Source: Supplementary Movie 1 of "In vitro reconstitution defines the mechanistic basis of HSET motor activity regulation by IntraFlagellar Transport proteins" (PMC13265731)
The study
The authors work in vitro with purified proteins and TIRF microscopy. They ask whether and how intraflagellar transport (IFT) proteins affect HSET (KIFC1), a human mitotic kinesin-14. No cells are filmed.

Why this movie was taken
It is the HSET + IFT52/70 condition of a single-particle assay; companion movies show HSET alone and HSET + IFT46. GMPCPP-stabilized porcine-brain microtubules are fixed to a passivated coverslip. GFP-HSET (0.5 nM) and SNAP-tagged IFT52/70 (1 nM; mouse IFT52, human IFT70), incubated together beforehand, are then flowed in with ATP. Three stacked panels show the same field in separate channels: tubulin (top, Atto 565), HSET (middle, GFP) and IFT52/70 (bottom, Alexa Fluor 647 on the SNAP tag). Contrast is inverted, so signal is dark on a light background. One image every 1.4 s; the printed clock runs from 0.0 to 170.8 s. Scale bar 3 µm.

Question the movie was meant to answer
How do HSET particles behave on microtubules when IFT52/70 is present, and where is the IFT52/70 signal relative to HSET and the microtubules?

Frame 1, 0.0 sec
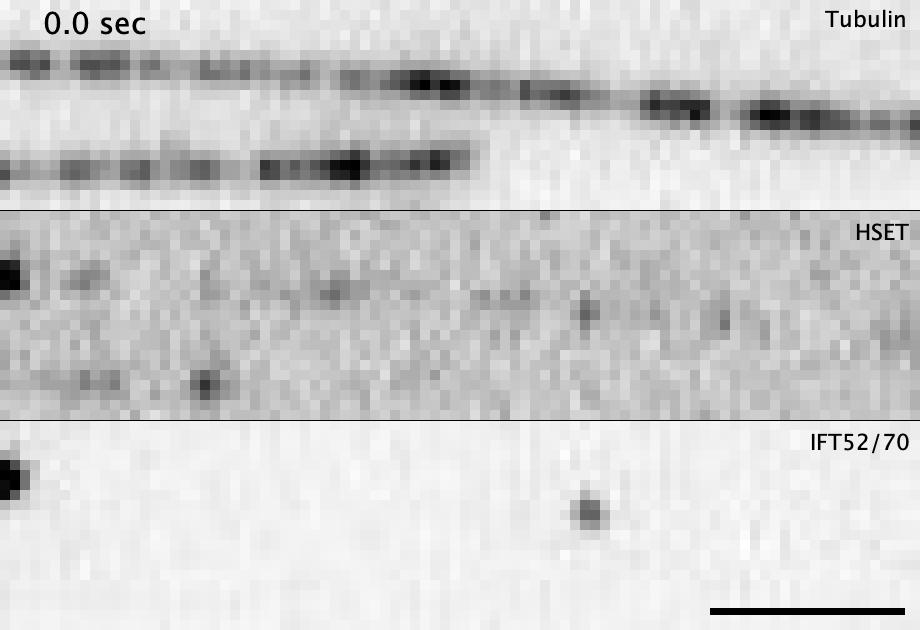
HSET is a minus-end-directed kinesin-14. It is a homodimer with C-terminal motor domains and an N-terminal tail that also binds microtubules, which lets it crosslink and slide spindle microtubules. In earlier in vitro work, single HSET dimers mostly diffused on a lone microtubule, whereas clusters of several motors could walk processively. IFT52 and IFT70 are partners within the IFT-B complex, best known for ciliary transport. The assay asks whether this pair binds HSET and changes how it moves, perhaps by bringing motors together. GMPCPP stops the microtubules from growing or shrinking, so displacement of a particle along them would come from motor stepping or diffusion.

At the start, two microtubules lie on the glass, one crossing the field and one ending within it; their polarity is not marked. HSET already decorates both, as weak patches and a few distinct particles. The strongest HSET particle, on the long microtubule at the field's edge, coincides with intense IFT52/70, so it is probably an assembly of many molecules. A second IFT52/70 spot farther along that microtubule overlaps a weaker HSET particle. The clear HSET particle on the short microtubule has no detectable IFT52/70, so HSET can bind without it. IFT52/70 is otherwise absent from both lattices. One frame cannot show which particles move.

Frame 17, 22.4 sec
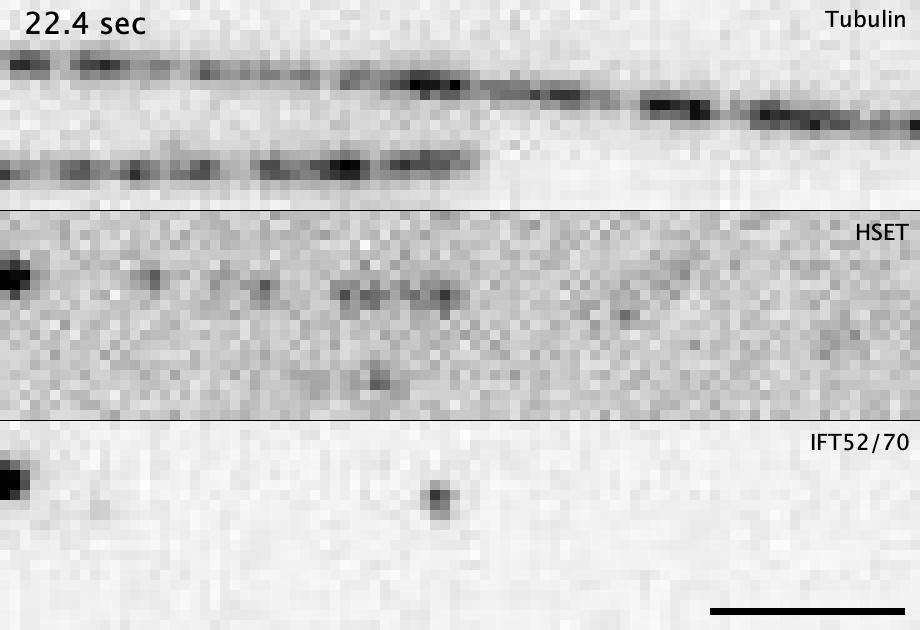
HSET and IFT52/70 now travel together along the long microtubule, as expected if IFT52/70 rides as cargo on active motors. The IFT52/70 spot present from the start, mostly with HSET beside or on top of it, moves about 2.3 µm in 22 s toward the end holding the large assembly, or 0.1 µm/s. The absence of backtracking favours motor stepping over diffusion, and HSET's known directionality suggests that this is the minus-end direction.

A second joint particle lands ahead of it at 9.8 s and covers about 3 µm the same way by 18.2 s. Most of that comes in two single-frame jumps of 1.2 and 0.9 µm, so diffusion or brief release probably adds to any stepping. At 11.2 s its strong HSET sits well behind its IFT52/70; one frame later HSET is where IFT52/70 had been. Channels exposed in turn, HSET first, would explain this. It would also explain why IFT52/70 is gone at 19.6 s while HSET still marks its last site, so departure of the whole complex is as likely as bleaching.

HSET without IFT52/70 still forms mostly weak, shifting patches on both microtubules, probably binding briefly or diffusing. The large assembly stays put; whether it marks a microtubule end or is stuck is unclear. The short microtubule recruits HSET but no distinct IFT52/70 particle, consistent with HSET-dependent recruitment but not proof of it.

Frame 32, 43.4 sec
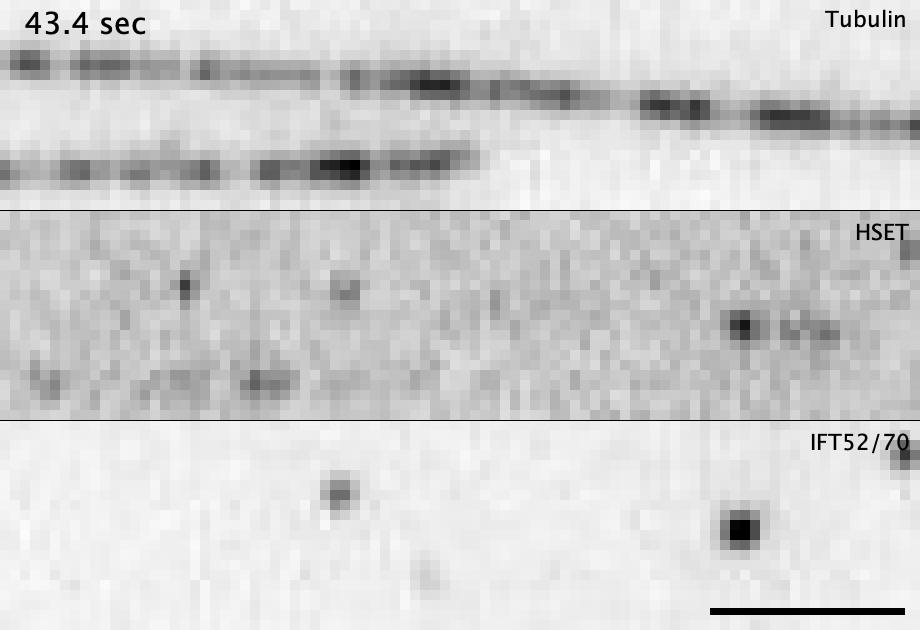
The long-lived HSET–IFT52/70 pair keeps moving the same way along the long microtubule, covering about 1.5 µm in 21 s with both signals together. This extends the case for a motor carrying its partner. Its progress is uneven: roughly 0.15 µm/s until 28 s, very little until about 39 s, then onward again, without sustained reversal. The pauses might reflect changes in how many motors engage.

Between 42.0 and 43.4 s the large assembly loses HSET and IFT52/70 together, so it probably detached or left the field as one unit; bleaching would rarely remove both at once. The earlier idea that it was stuck therefore weakens. By 42.0 s a new, bright HSET–IFT52/70 particle has appeared elsewhere on this microtubule, probably landing preassembled. Another pair, lying off both visible lattices from about 38 s, suggests that the complex does not need a microtubule to hold together.

HSET alone is mostly weak and shifting, with no consistent direction, although one bright HSET particle without IFT52/70 occupies the long microtubule for a single frame at 37.8 s. A faint IFT52/70 spot on the short microtubule lacks clear HSET, so its significance is uncertain.

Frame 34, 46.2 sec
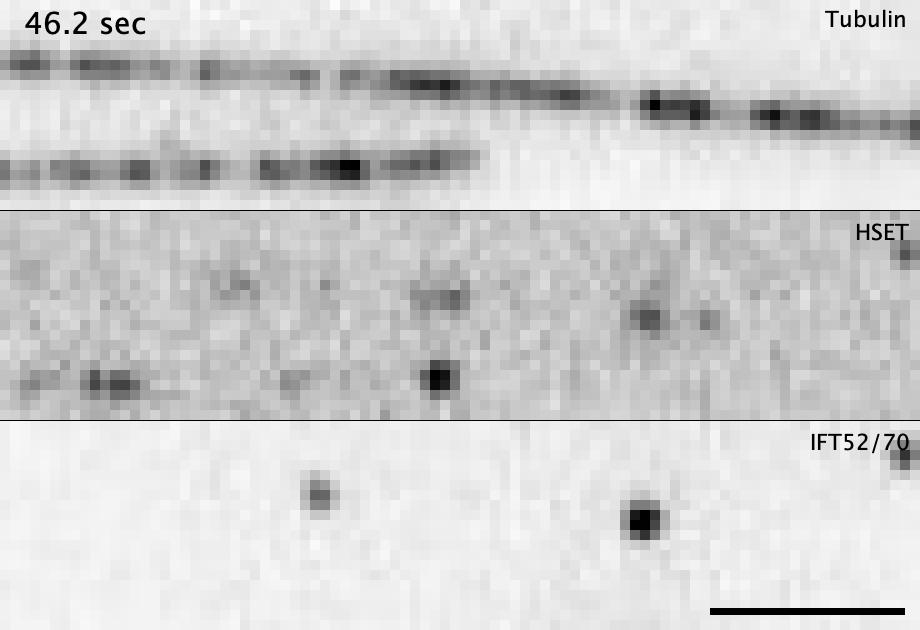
IFT52/70-bearing HSET keeps moving the same way along the long microtubule, but not at one speed. The long-lived pair advances about 0.3 µm in 2.8 s, near its usual 0.1 µm/s. The bright newcomer covers about 1.5 µm, over 1 µm of it within the first 1.4 s. That is much faster than the long-lived pair's stepping and resembles the early leader's jumps, so it probably includes diffusion or a brief release and rebinding.

Mid-interval, its strongest HSET signal lies behind the IFT52/70, near where IFT52/70 was one frame earlier, but the two coincide again by 46.2 s. Channels exposed one after another, HSET first, could explain this without separation.

On the short microtubule, a bright HSET particle lands near the visible end with IFT52/70. The earlier faint IFT52/70 spot, which seemed to lack HSET, may have been this arrival. By 46.2 s IFT52/70 is gone while HSET remains. The partner may have unbound or bleached, or the whole complex may have left after that frame's HSET exposure, so this does not show that HSET outlasts its partner. The off-lattice pair is still, arguing against stage drift.

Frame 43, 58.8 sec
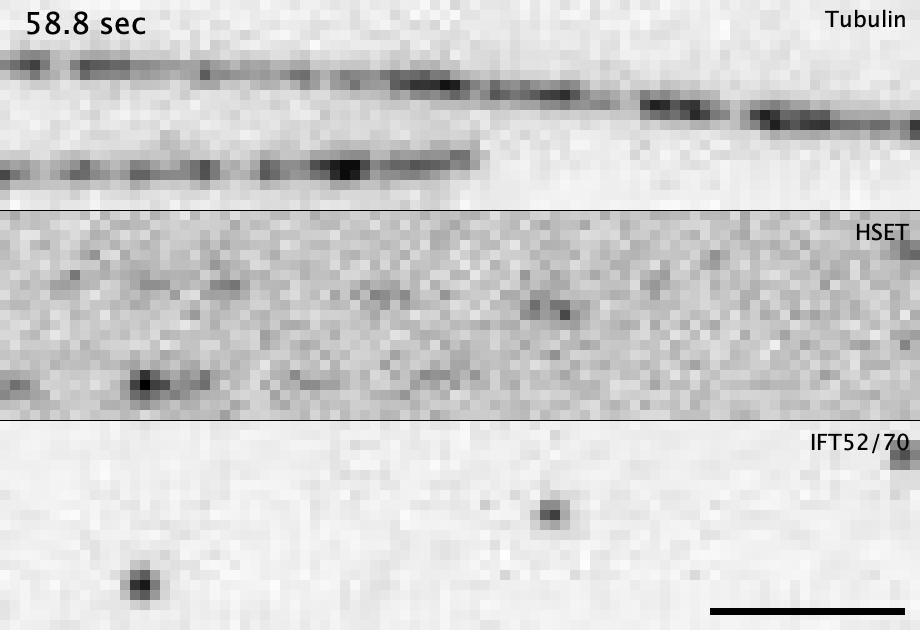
HSET–IFT52/70 complexes now show a second kind of motion, back-and-forth movement, alongside directed travel. The long-lived pair is still directed: its IFT52/70 advances about 0.6 µm in 7 s, near its earlier 0.1 µm/s, then disappears by 54.6 s. Weak HSET marks the site for that one frame, so the whole complex may have left between exposures, although bleaching or partner loss is possible.

The bright newcomer's IFT52/70 instead jumps back about 0.7 µm by 47.6 s, then forward 0.5 µm by 49.0 s. In each frame strong HSET lies nearer to where IFT52/70 was one frame earlier, or close to it, and it too reverses. IFT52/70 is gone by 50.4 s and HSET by 51.8 s, again one frame later. I earlier grouped this particle with the directed ones; the reversals point to diffusion, probably of both proteins as one complex imaged HSET first.

A new pair lands on the long microtubule by 54.6 s and wavers with little net progress. By 58.8 s another has bound the short microtubule, where bright HSET and IFT52/70 coincide, clearer evidence of joint binding there. HSET alone still comes and goes; one weak particle without IFT52/70 drifts about 1.5 µm the opposite way along the long microtubule between 43 and 49 s, plausible for diffusion and unlike the pairs.

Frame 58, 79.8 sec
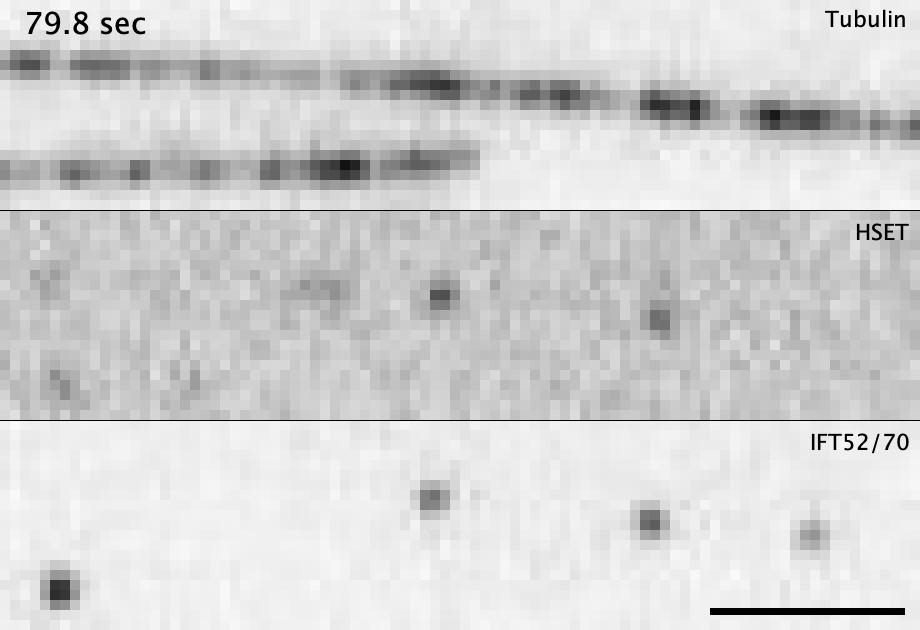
HSET and IFT52/70 now travel together on both microtubules, at a pace that favours motor-driven transport of a joint complex. On the long one, the pair I described as wavering has proved to be directed: it covers about 1.8 µm in 21 s, near 0.09 µm/s, with only a brief stall around 73–76 s. On the short one, the complex moves away from the visible end, about 1 µm in 11 s. It then stalls or slips slightly before advancing again by 79.8 s. If HSET drives it, that visible end is the plus end. Its HSET signal weakens while IFT52/70 stays strong, through GFP bleaching or motor loss.

IFT52/70 also lands on the long microtubule by 75.6 s with faint HSET, clearer by 79.8 s; another, dimmer spot lacks obvious HSET. HSET alone remains brief, shifting or smeared, as expected for diffusion. The off-lattice pair loses both signals between 72.8 and 75.6 s, suggesting that it left as one unit.

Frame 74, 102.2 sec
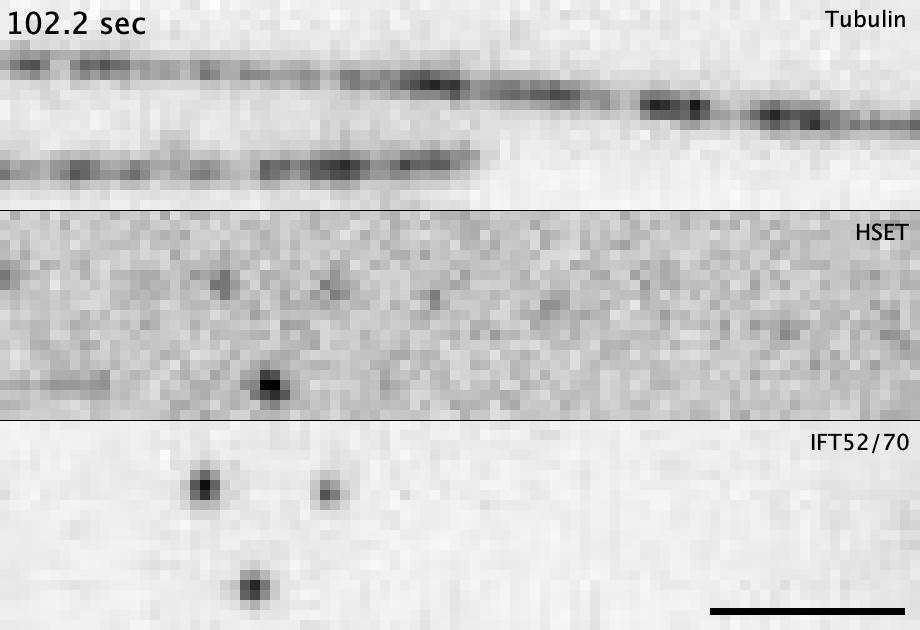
HSET–IFT52/70 complexes keep advancing in the shared direction, while another shows that joint binding does not guarantee directed travel. The established pair on the long microtubule covers about 1.6 µm in 22 s, or 0.07 µm/s, with a brief stall near 95–99 s. Bright IFT52/70 lands there by 92.4 s, is matched by HSET a frame later, and moves the same way about 1.4 µm in 10 s, faster after 98 s. Its HSET dims while IFT52/70 stays strong.

On the short microtubule, the older complex slips slightly and pauses, then resumes at roughly 0.1 µm/s until it leaves the field after 98 s. HSET beneath it brightened at 84 s, so bleaching alone cannot explain its earlier dimming; motors may exchange. A newcomer seen from 95.2 s, soon with strong HSET, shifts about 0.4 µm toward the visible end, but neither protein is distinct there at 99.4 s. IFT52/70 is back at 100.8 s and moves about 0.5 µm away from that end by 102.2 s, when strong HSET returns. This could be one complex rebinding or a second arrival, so it is not yet evidence of a run.

The bound IFT52/70 spots farther along the long microtubule vanish by 86.8 s, while another spot sits still off both lattices with HSET from 85 to 90 s. HSET alone remains patchy or smeared along the lattice, consistent with rapid diffusion.

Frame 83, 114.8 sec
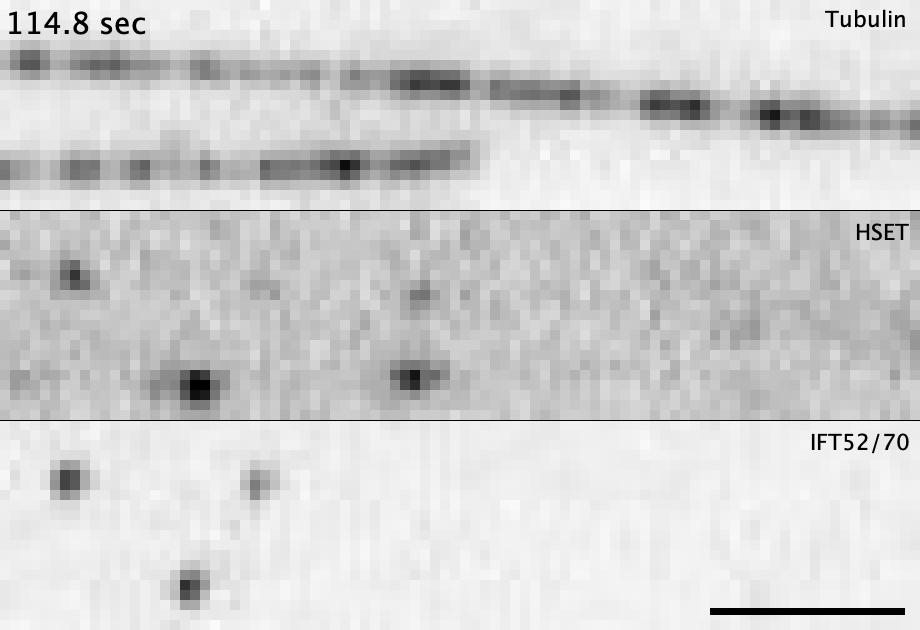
HSET-IFT52/70 complexes are now moving on both microtubules, best explained by minus-end-directed stepping. On the long microtubule the leading IFT52/70 covers about 2 µm in 11 s after 103.6 s, or 0.18 µm/s, with little pausing. Its HSET, faint at 102.2 s, is clear from 103.6 s as the run begins. The dimmer trailing IFT52/70, over weaker, intermittent HSET, covers about 1.1 µm in 12.6 s, half that speed. More engaged motors might explain the difference, but two particles cannot establish it.

On the short microtubule the complex present since 100.8 s proves directed, with one interruption: its IFT52/70 slips back about 0.4 µm at 106.4 s, then travels roughly 1.2 µm away from the visible end by 114.8 s, with strong HSET throughout. The two signals separate most during the slip, and one frame later HSET lies where IFT52/70 had been, as expected if it moves between channel exposures.

By 114.8 s a bright HSET particle without IFT52/70 has landed nearer that end. Other HSET alone remains smeared or brief, consistent with diffusion.

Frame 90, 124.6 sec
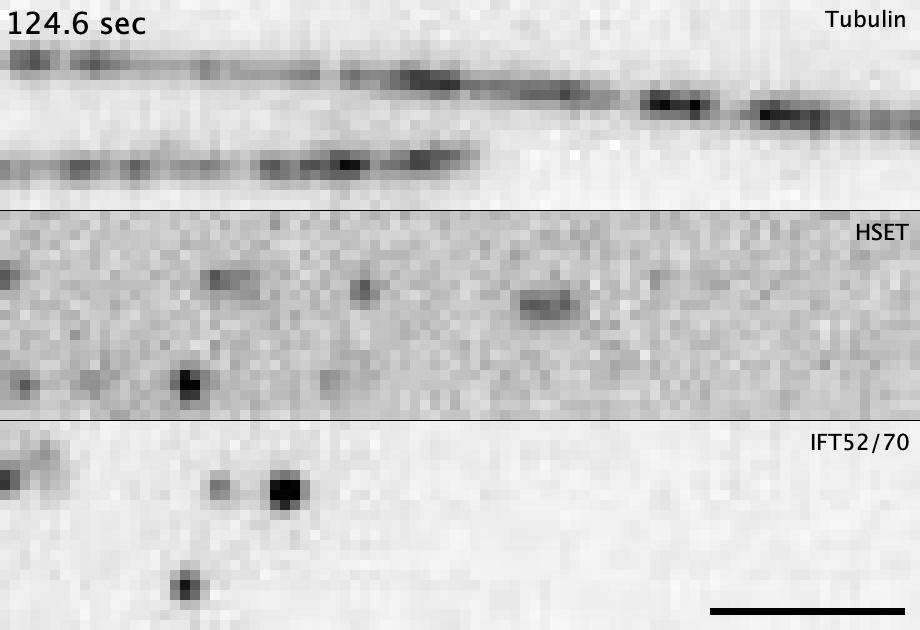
HSET–IFT52/70 complexes alternate between runs and pauses even while both proteins stay bound. On the long microtubule, the leading IFT52/70 moves about 0.9 µm in 5.6 s, or 0.16 µm/s, with HSET. From 120.4 s it stalls at the field's edge, near where the large assembly sat; a lattice end might stop it, but none is resolved. The trailing pair creeps about 0.6 µm in 9.8 s, near 0.06 µm/s, though its HSET is now clearer. The short-microtubule complex, directed until now, barely moves despite the strongest HSET in view, so abundant motor does not ensure continuous stepping.

A faint IFT52/70 landing farther along the long microtubule at 120.4 s is replaced by HSET alone there at 121.8 s, gone by 123.2 s, as a brief joint visit would appear if HSET is exposed first. At 124.6 s very bright IFT52/70 appears on that microtubule without matching HSET; it may have landed after the HSET exposure, so HSET-independent binding remains unproven. The bright HSET without IFT52/70 near the short microtubule's end left or faded within 1.4 s, but another such particle, on the long microtubule, wavers within about 0.3 µm from 121.8 s to 124.6 s. HSET alone can therefore linger without making a run.

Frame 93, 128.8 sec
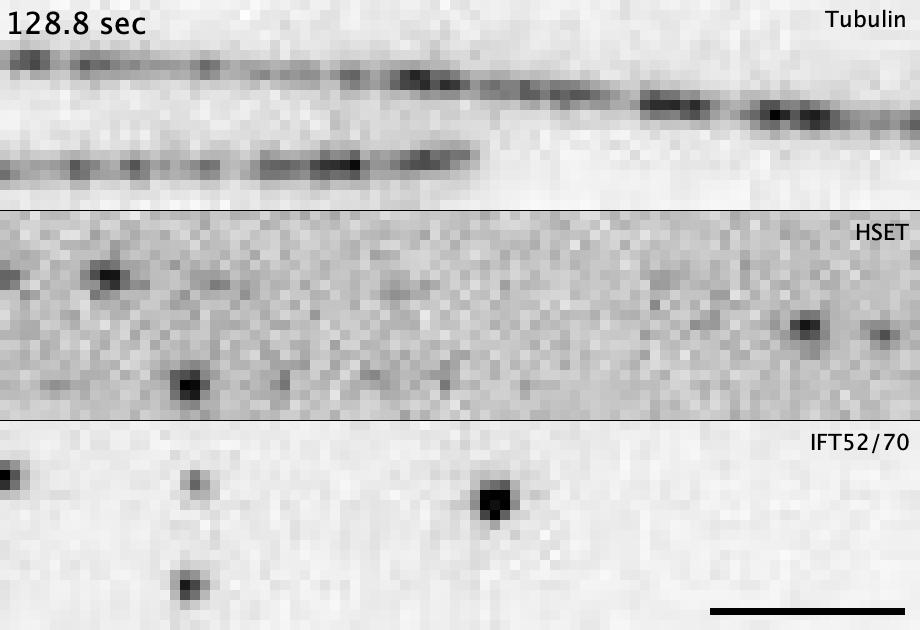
HSET and IFT52/70 also bind the lattice together for very short visits, alongside the slower runs. The very bright IFT52/70 that had no matching HSET at 124.6 s is followed at 126.0 s by strong HSET at the same site, now without IFT52/70; both are absent by 127.4 s. One complex that landed after the first HSET exposure and left before the next IFT52/70 exposure explains this order, so the case for HSET-independent binding weakens, though separate arrivals remain possible. Another bright IFT52/70 appears without clear HSET farther along at 128.8 s, perhaps by the same timing effect.

The trailing pair still steps in the shared direction, about 0.35 µm in 4.2 s, or 0.08 µm/s, as its HSET fades. The complexes at the field's edge and on the short microtubule keep both proteins but remain stalled, so binding and stepping are separable. Meanwhile, bright HSET without IFT52/70 lands on the long microtubule by 128.8 s.

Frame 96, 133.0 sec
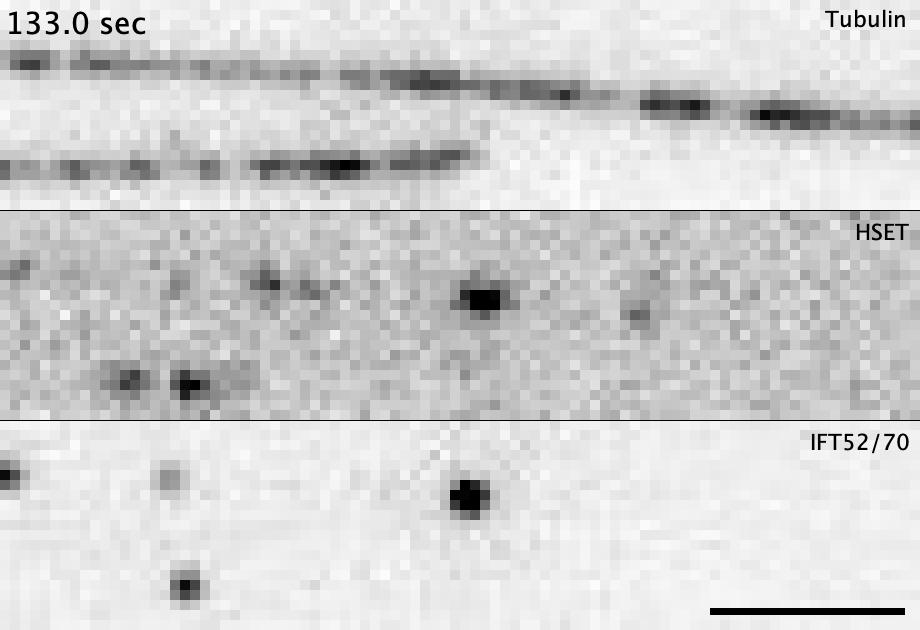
A newly landed HSET–IFT52/70 complex begins to travel along the long microtubule. The very bright IFT52/70 that had no clear HSET at 128.8 s has strong HSET beside or beneath it from 130.2 s onward. This fits the complex landing between the two channel exposures, although IFT52/70 binding first and HSET joining later is not excluded. Its IFT52/70 moves about 0.4 µm in the shared direction in 4.2 s, or 0.1 µm/s, mostly after 131.6 s. HSET then appears slightly behind, perhaps because of exposure order. Motor stepping is likely, but the run is still short.

The trailing IFT52/70 keeps a similar pace while dimming, over weak, diffuse HSET. The complex on the short microtubule remains stalled despite strong HSET, and the one at the field's edge also stays put as its HSET fades by 133.0 s.

The bright HSET particles without IFT52/70 on the long microtubule are lost or much weaker by 130.2 s. Fresh HSET patches without it appear on both lattices by 133.0 s, consistent with brief binding or diffusion.

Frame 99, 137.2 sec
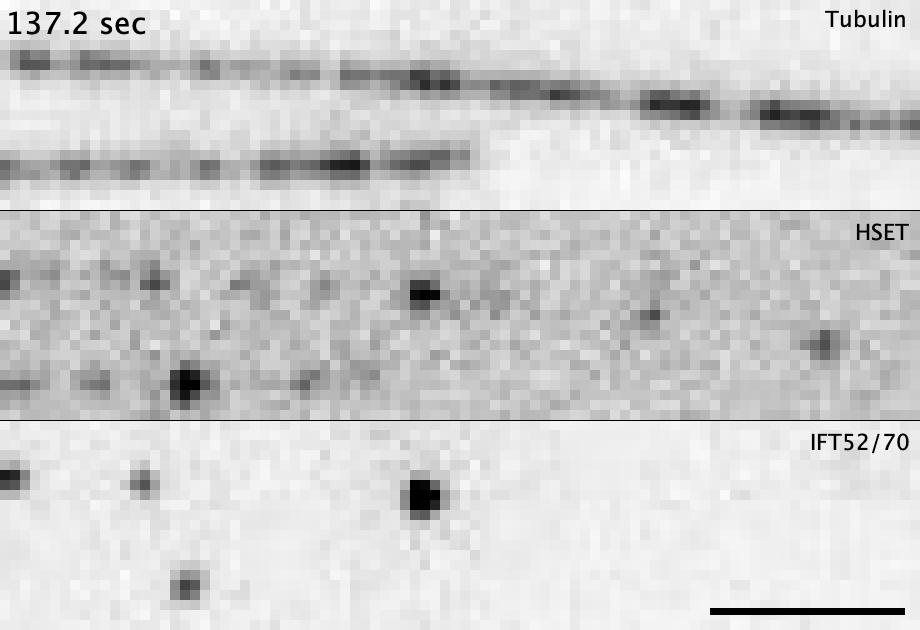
The newly landed HSET–IFT52/70 complex on the long microtubule extends its run, strengthening the case for motor-driven transport of both proteins. IFT52/70 advances about 0.7 µm in 4.2 s with no reversal. The pace is uneven: near 0.1 µm/s until 135.8 s, then about 0.4 µm in the last 1.4 s. HSET stays strong and closely overlaps it, so the slight lag at 133.0 s was not lasting separation. The final spurt could be faster stepping or a diffusive slip.

The trailing complex moves about 0.4 µm the same way, near 0.09 µm/s, and its HSET becomes distinct again from 135.8 s. HSET also strengthens again beside the stalled IFT52/70 at the field's edge. These recoveries argue against permanent GFP bleaching and suggest motor exchange or nearby HSET diffusing in. The short-microtubule complex remains stalled with strong HSET. Elsewhere, HSET without IFT52/70 forms faint patches that shift between frames on both lattices, consistent with brief binding or diffusion.

